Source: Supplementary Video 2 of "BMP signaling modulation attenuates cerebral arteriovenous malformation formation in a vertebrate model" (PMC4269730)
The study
The author injects a splice-blocking morpholino against alk1, a TGF-beta family type I receptor, into one-cell Tg(flk1:EGFP) zebrafish to model arteriovenous malformations, and tests whether losartan, added at 24 h after fertilization, changes vessels, body shape, circulation and SMAD1 phosphorylation.

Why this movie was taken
Circulation was watched directly by light microscopy in uninjected, morphant-control (DMSO) and losartan-treated morphants (20 or 100 µmol/L). The caption gives no details; Videos 2 to 4 are cited together for the morphant groups, so from the order this is probably a morphant-control embryo, but a treated one cannot be excluded. One living embryo is seen from the side, head to the left, in a single panel. The view is in reflected or transmitted light, with no fluorescent marker evident; colours are natural. The exact age, frame interval and scale are not given. About half of the 654 frames are duplicates.

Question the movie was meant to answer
Is blood flow visible in this embryo, and in which parts of the head, body and tail?

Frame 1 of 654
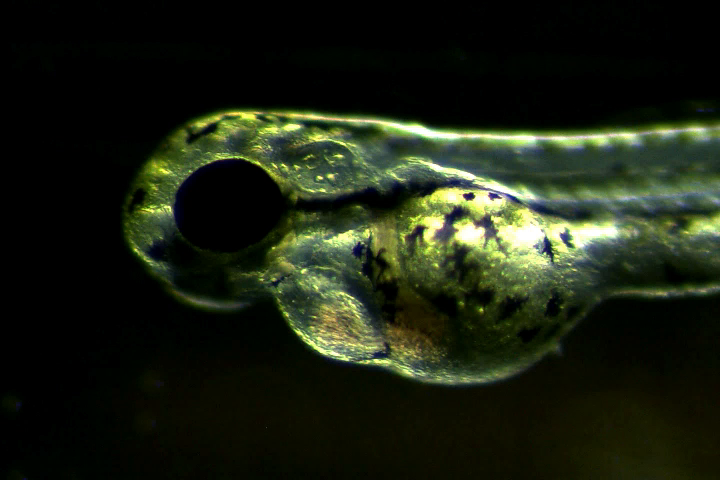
The heart of this zebrafish embryo sits beneath the head in the pericardial sac, just in front of the yolk. Normally, blood collects over the yolk in the common cardinal veins, enters the atrium and is driven by the ventricle through the aortic arches to the head, then along the dorsal aorta to the trunk and tail. Alk1 acts in arterial endothelium that senses flow, where BMP9/10 signalling through SMAD1/5 limits vessel calibre. In other alk1-deficient zebrafish, cranial arteries enlarge and connect abnormally to veins, so blood short-circuits through the head and the trunk and tail are under-perfused. The movie asks where blood still moves in this embryo, probably an untreated morphant.

Haemoglobin gives unlabelled red cells their own contrast: a reddish tint fills the heart region and continues onto the front of the yolk, probably the venous inflow. Blood has therefore formed and reached the heart, though one still frame cannot show whether it is flowing or pooled. The pericardial region bulges, perhaps with mild oedema. The pigmented eye, ear with otoliths and scattered melanophores suggest two to four days of development. The anterior trunk looks straight, but the tail lies outside the view, so its perfusion cannot be judged yet.

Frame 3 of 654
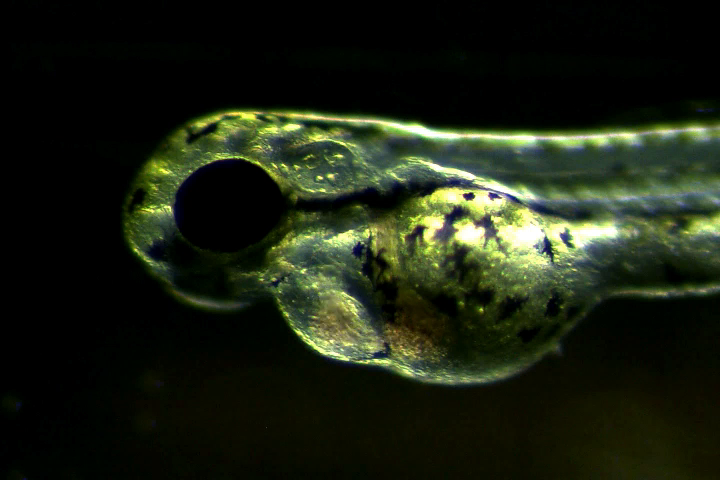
The heart is beating: within two frames the blood inside it has been redistributed while the eye, ear and trunk stay still, so the change comes from the heart itself and not from the embryo drifting. The reddish patch in the chamber nearest the body wall turns paler and its upper part blurs, as expected if the myocardium is moving and shifting red cells during a contraction cycle. Two moments cannot show whether this chamber is filling or emptying, or whether it is atrium or ventricle.

On the front of the yolk, the grainy pattern of red cells also changes, so this blood is probably moving rather than clotted. The pale band descending behind the heart, probably the common cardinal vein that feeds this pool, turns from smooth streaks to a grainier texture. A narrow vessel running from the front of the heart toward the back of the eye does the same, while the neighbouring ear keeps its texture, so red cells are probably moving in the head as well. Cardiac motion alone does not prove forward flow, and the direction in either vessel cannot be told yet. The trunk shows no change.

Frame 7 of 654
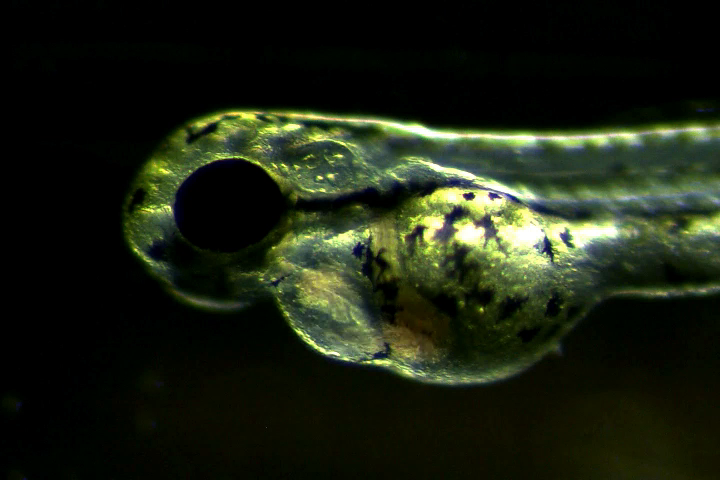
The heart is passing blood between its chambers. The reddish blood that filled the chamber against the ventral pericardial wall now lies in the upper chamber, nearer the head, leaving the lower one pale. The transfer took no more than two frames, and the upper chamber then stayed full. The lower chamber adjoins the blood on the yolk, so it is probably the atrium; its contraction would push red cells through the atrioventricular canal into the relaxed ventricle. Overlapping chambers in side view leave those identities provisional.

Venous return appears to follow. Red cells on the front of the yolk were grainy while the lower chamber was full and just after it emptied, but are now smeared into streaks toward the heart, as expected when they speed up into a relaxing atrium. The probable common cardinal vein shows the same change from grainy to streaked, which favours pulsatile inflow over mere sloshing.

The head takes part in the same pulse. The narrow vessel between the heart and the back of the eye, and a fainter channel running from behind the eye under the ear to the cardinal vein, were grainy during the transfer and are smooth again now. Red cells therefore probably move through cranial vessels, although whether they carry ejected blood is not yet shown. The trunk shows no such change.

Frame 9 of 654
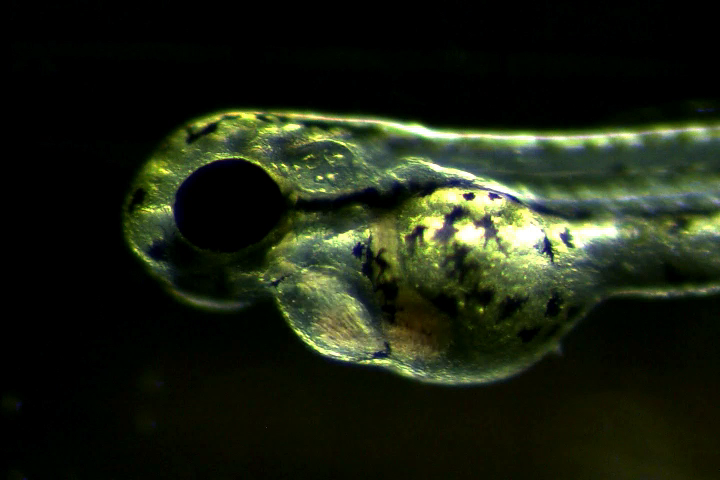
The heart is refilling about two thirds of the way through a beat: the probable atrium, pale a moment ago, is reddish with red cells again, while the probable ventricle nearer the head has lost most of its tint. The switch fell between one sampled view and the next, two frames apart, so the two chambers are filling in alternation, as expected when the atrium relaxes while the ventricle contracts.

Fine diagonal streaks within the refilled chamber are probably red cells moving during the exposure, although folds in the chamber wall could look similar. The reddish venous pool on the yolk persists and remains smeared, consistent with continued inflow from that side. The loss of blood from the upper chamber does not by itself prove ejection, because some could have leaked back through the atrioventricular canal. The narrow vessel between the heart and the back of the eye is smooth now, as it would be if its red cells were moving too fast to resolve while the ventricle empties, but a smooth vessel cannot show direction. No moving column is evident in the trunk.

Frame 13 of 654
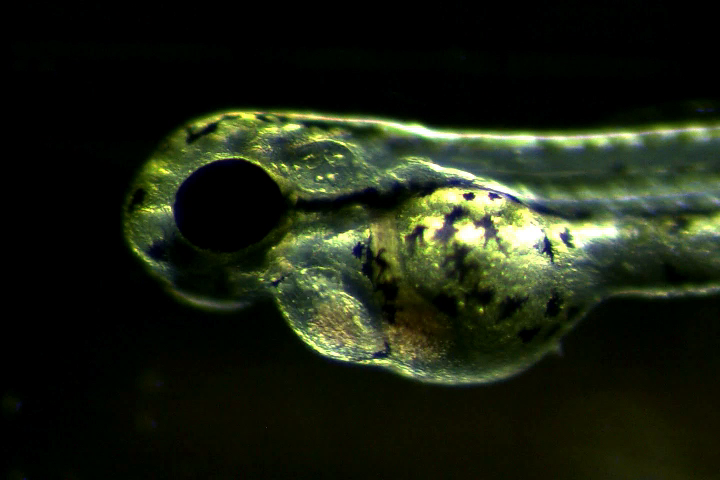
The probable atrium finishes filling and inflow slows before its next contraction, about one full beat after the movie began. Its reddish patch is broader and reaches further toward the head, and the diagonal streaks inside it have given way to distinct grains. Since the streaks vanished as the chamber filled, they were more likely fast-moving red cells than wall folds. Red cells on the front of the yolk sharpen into grains at the same moment, so chamber and venous pool slow together, as expected when a filled atrium no longer has room to draw blood in.

This grainy, full state resembles the start of the movie, so inflow appears to pulse with each beat. The probable ventricle remains pale with a crisper upper outline, consistent with an emptied chamber near the end of contraction. The probable common cardinal vein, the channel under the ear and the narrow vessel behind the eye are all still smooth, so cells in these large vessels probably keep running while the pool slows. No moving column is evident in the trunk.

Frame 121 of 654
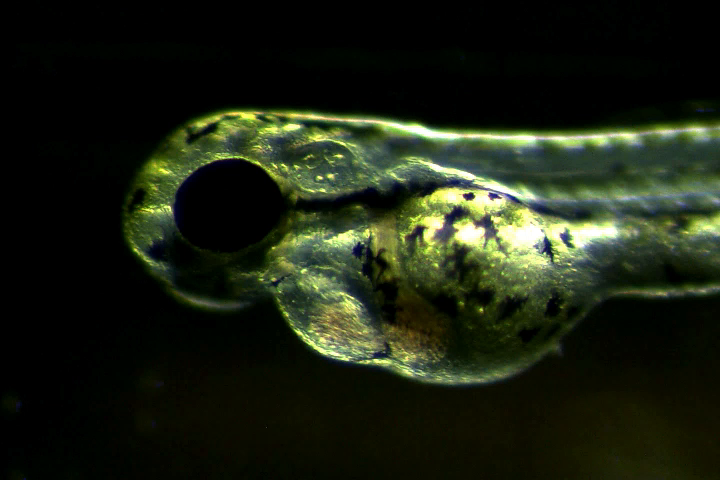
The heart has kept beating for roughly nine cycles with no sign of failing, and it is now clear that its blood reaches the head and returns. Red cells still fill the probable atrium, pass to the probable ventricle and are replaced from the yolk. A beat takes about twelve frames, and neither the chambers nor the pericardial sac have visibly swollen. Both emptying and refilling of the atrium pass through a stage when blood spans the two chambers, as expected for flow through the atrioventricular canal.

The cranial vessels pulse with the heart. Around each atrial contraction, single red cells become visible in the narrow vessel behind the eye, in a channel running from the back of the eye under the ear, and in the probable common cardinal vein it joins. In those slow moments cells in the narrow vessel step away from the heart toward the eye, so it is probably an aortic arch or an artery fed by one, although a small vein draining upward is not excluded. Cells under the ear step tailward, and those in the cardinal vein step down toward the yolk. The channel under the ear is therefore probably the main head vein (primary head sinus), returning cranial blood to the heart.

Between these moments all three vessels smear, as expected at higher speed. The trunk shows no moving cells, but it is out of focus.

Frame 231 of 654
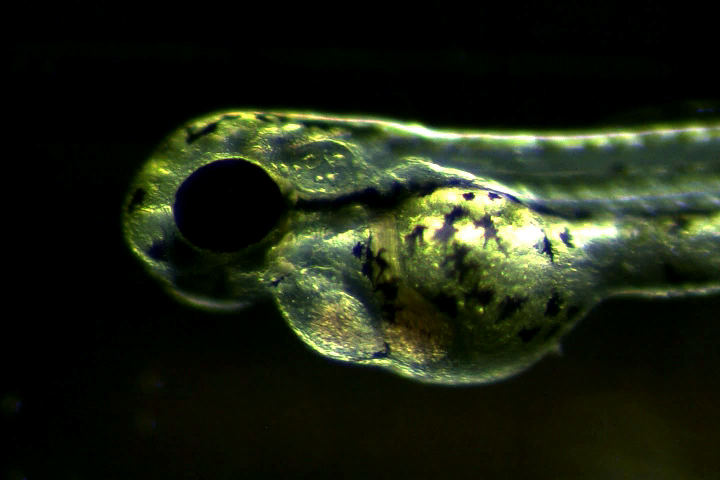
The heart holds the same rhythm and stroke pattern through about nine more beats, still roughly twelve frames each, so the circulation appears steady. At matching stages the probable atrium fills to a similar size, and neither the pericardial sac nor the venous pool on the yolk has visibly enlarged.

The probable common cardinal vein adds detail: its red cells turn grainy only briefly, as atrial blood reaches the ventricle, then streak again while the ventricle is still full. Venous inflow therefore seems to resume as the atrium relaxes, before visible ventricular emptying; atrial blood reappears slightly later. Sampling is too coarse to exclude some backflow through the atrioventricular canal.

The head vein under the ear keeps exactly this time course, and its cells still step toward the cardinal vein, so part of the return comes from the head. Cells in the probable arterial vessel behind the eye still step away from the heart, which supports forward outflow. The cardinal vein normally drains both head and trunk, so a cranial shunt could keep it flowing while the trunk is starved, but ordinary cranial perfusion would look the same here. The trunk shows no moving cells and is too blurred to judge.

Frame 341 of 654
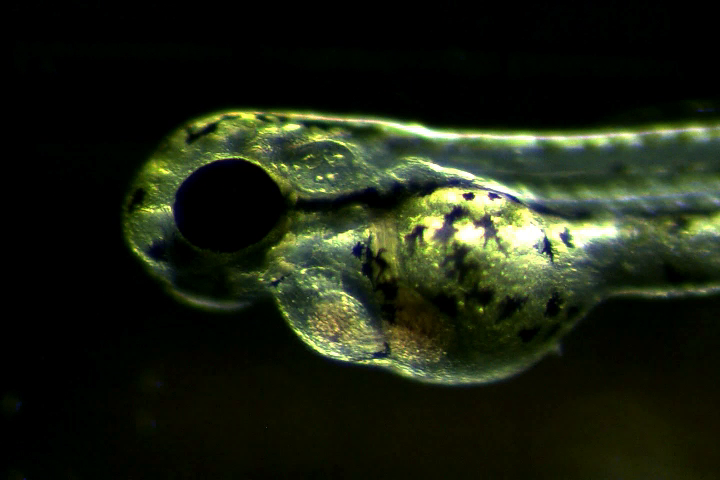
The heart keeps the same working pattern through about nine more beats, still near twelve frames each. The atrium refills to a similar extent, and neither the pericardial sac nor the yolk pool has visibly swollen, so this circulation shows no sign of decompensating.

The venous side appears to act as a small reservoir. Red cells in the probable common cardinal vein turn grainy as the atrium contracts, and in several beats they streak again while the ventricle is still full and the yolk pool is still grainy. In the last beat the vein stays grainy until the ventricle has filled, and both vein and pool smear as the atrium starts to refill. Flow in the vein thus resumes at about the moment the atrium relaxes, and the pool follows at the same time or slightly later. The pool's acceleration supports venous filling, though some backflow from the ventricle remains possible.

The head vein under the ear slows and speeds up together with the cardinal vein, so the atrial pulse is felt back into the head. In the probable arterial vessel behind the eye, cells still step away from the heart during their slow phase. No moving cells can be made out in the blurred trunk.

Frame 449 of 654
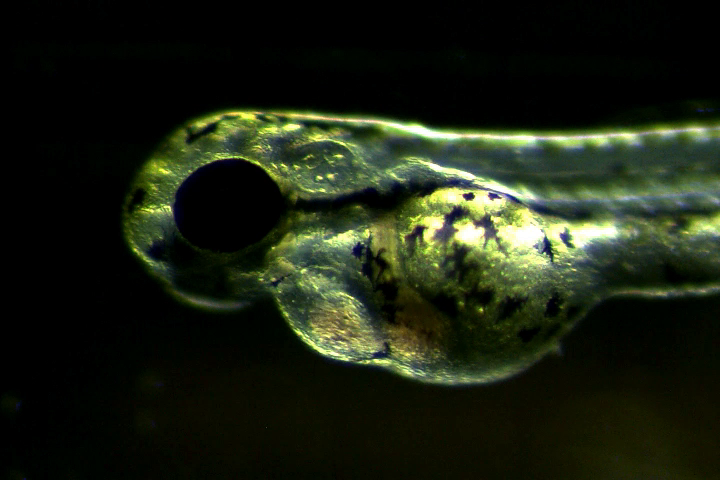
The heart sustains the same circulation through about nine more beats, still near twelve frames each, with no visible enlargement of the chambers, pericardial sac or yolk pool. The probable atrium is again reddish and streaked as it refills, while the ventricle is pale.

Atrial emptying is caught midway in this beat: blurred blood spans both chambers between the full-atrium and full-ventricle stages, which supports forward transfer through the atrioventricular canal. Red cells in the probable common cardinal vein become grainy during this transfer and streak again once the ventricle is full. The contracting atrium therefore probably raises pressure at its inlet and briefly checks venous inflow. It does not visibly reverse it: wherever the cells can be followed through their slow phase in these beats, they still step toward the yolk and heart.

The head vein under the ear and the probable arterial vessel behind the eye become grainy at the same transfer, the first draining toward the cardinal vein and the second leading away from the heart. Blood is therefore entering and leaving the head in every beat that can be read. Steady return argues against failing cardiac output, but not against a cranial shunt. The trunk is too blurred to judge, and the tail remains out of view.

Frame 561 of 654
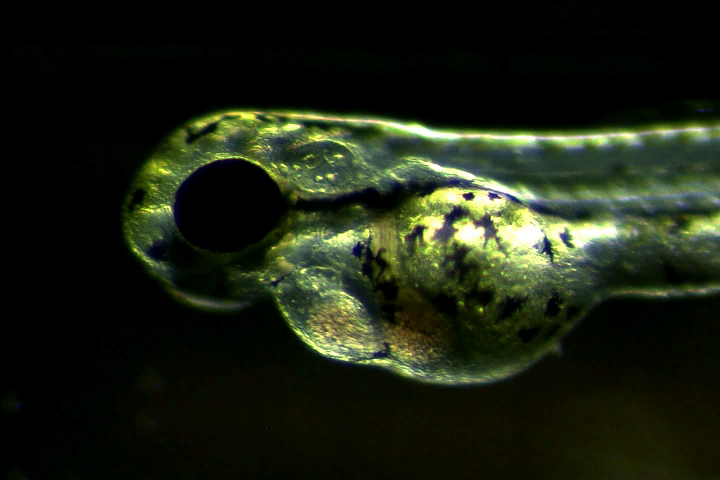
The heart is holding its output pattern through about nine more beats, still near twelve frames each, and the probable atrium refills to a similar extent as before. Neither the pericardial sac nor the venous pool on the yolk has visibly enlarged, so the circulation remains compensated over this short recording.

In the current frame the atrium is full and its red cells are grainy, as are those in the yolk pool, while cells in the probable common cardinal vein remain drawn into fine streaks. The vein therefore probably keeps delivering blood after atrial filling slows, and the compliant pool may take up the excess, which supports its role as a reservoir. In this beat the pool already begins to smear while the ventricle is still full and the atrium pale, consistent with inflow resuming as the atrium relaxes.

Outflow and return in the head differ slightly in timing. In the probable arterial vessel behind the eye, cells turn grainy while the ventricle is still empty and the atrium full, a little before those in the cardinal vein are slowest, and streak once the ventricle is full again. An artery should slow in this way during ventricular diastole, whereas the vein is checked mainly by atrial contraction. Flow through the head is thus visible, but a shunt is neither shown nor excluded.

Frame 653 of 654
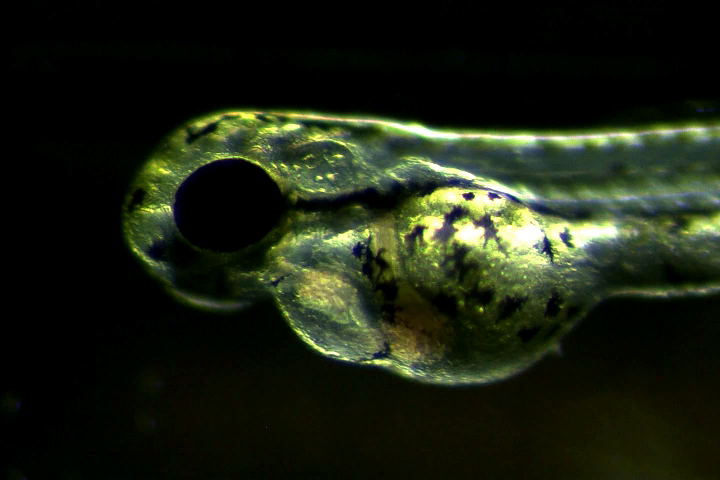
The heart finishes the recording still pumping, after about eight more beats at the same twelve-frame rhythm and with no visible swelling of the pericardial sac or venous pool. The final cycle shows its timing: the probable atrium refills as the ventricle empties within a few frames, holds its blood for roughly half the beat, then passes it quickly to the ventricle, which is now full while the atrium is pale.

Red cells in the probable common cardinal vein turn grainy during this transfer and are now smoothly streaked again. The yolk pool is smeared too, before atrial refilling is visible, so inflow probably resumes as the atrium relaxes, although venous pressure alone could push blood into the pool. The probable arterial vessel behind the eye turns grainy earlier in this cycle, while the ventricle is still empty, and the head vein under the ear follows the cardinal vein.

The movie therefore shows blood moving through the heart, yolk and probable cardinal vein, and also in the head: toward the eye in a vessel leading away from the heart, and back under the ear into the cardinal vein. It shows no discernible flow in the anterior trunk, which is out of focus, and the tail is outside the view. Neither a cranial shunt nor any drug effect can be judged from this embryo alone.

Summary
The heart of this embryo, probably an untreated alk1 morphant, pumps blood steadily from first frame to last. Red cells, visible by their haemoglobin, collect on the front of the yolk, fill the probable atrium and pass to the probable ventricle nearer the head. In the first beat, the atrium is full at frame 1, the ventricle at frame 7, and the atrium is refilling by frame 9. The recording holds about 54 beats of 12.2 frames each, with no pause or dropped beat. True rate is unknown because the frame interval is not given.

Blood also moves in the head. During the slow phase of each readable beat, red cells in a narrow vessel behind the eye step away from the heart, probably in an aortic arch or an artery fed by one. Cells in a channel running from the back of the eye under the ear, probably the primary head sinus, step tailward and join the probable common cardinal vein, where cells step toward the yolk and heart. These vessels turn grainy around atrial contraction and streak in between, so flow is pulsatile; in the cardinal vein no reversal was seen where cells could be followed. At frame 653 the ventricle is full and the atrium pale. The chambers, pericardial sac and yolk pool did not visibly enlarge. Chamber and vessel identities remain provisional.

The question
The movie answers this for the head but not for the trunk or tail. Blood movement is clear in the heart (frames 1, 7, 9 and 653), on the front of the yolk, in the probable common cardinal vein, and in at least two cranial vessels (for example frames 5, 27, 113, 441 and 651). In the anterior trunk no moving cells can be discerned in any frame, but the trunk is out of focus, so this is not proof of absent flow. In Video 3 of the same study, an embryo of unstated group lit in the same way, moving blood is visible along the trunk and tail in a whole-body view. Here the tail lies outside the view. A cranial shunt is neither shown nor excluded, because normal cranial circulation would also send blood out and back, and one embryo of uncertain treatment cannot show a losartan effect.

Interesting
First, the probable artery and the veins slow at slightly different stages. The vessel behind the eye becomes grainy while the ventricle is empty, a little before the cardinal vein, which is slowest during atrial contraction (frames 549 to 553). This fits arterial diastole against an atrial pulse in the vein. Confidence is moderate, since an upward-draining vein is not excluded; high-speed imaging of gata1:dsRed red cells in flk1:EGFP vessels would settle it and measure the share of output entering the head.

Second, the yolk pool and the cardinal vein change speed at different stages of the beat, with the vein streaking while the pool is still grainy (frame 561). The pool may act as a compliant reservoir. Confidence is moderate, since sampling is coarse.

Third, the pericardial region bulges and a large venous pool persists. This could mean mild oedema or high venous return through a shunt, or simply normal anatomy for the stage. Confidence is low. Stage-matched siblings, pericardial area and flow measurements in head and trunk veins would separate these.

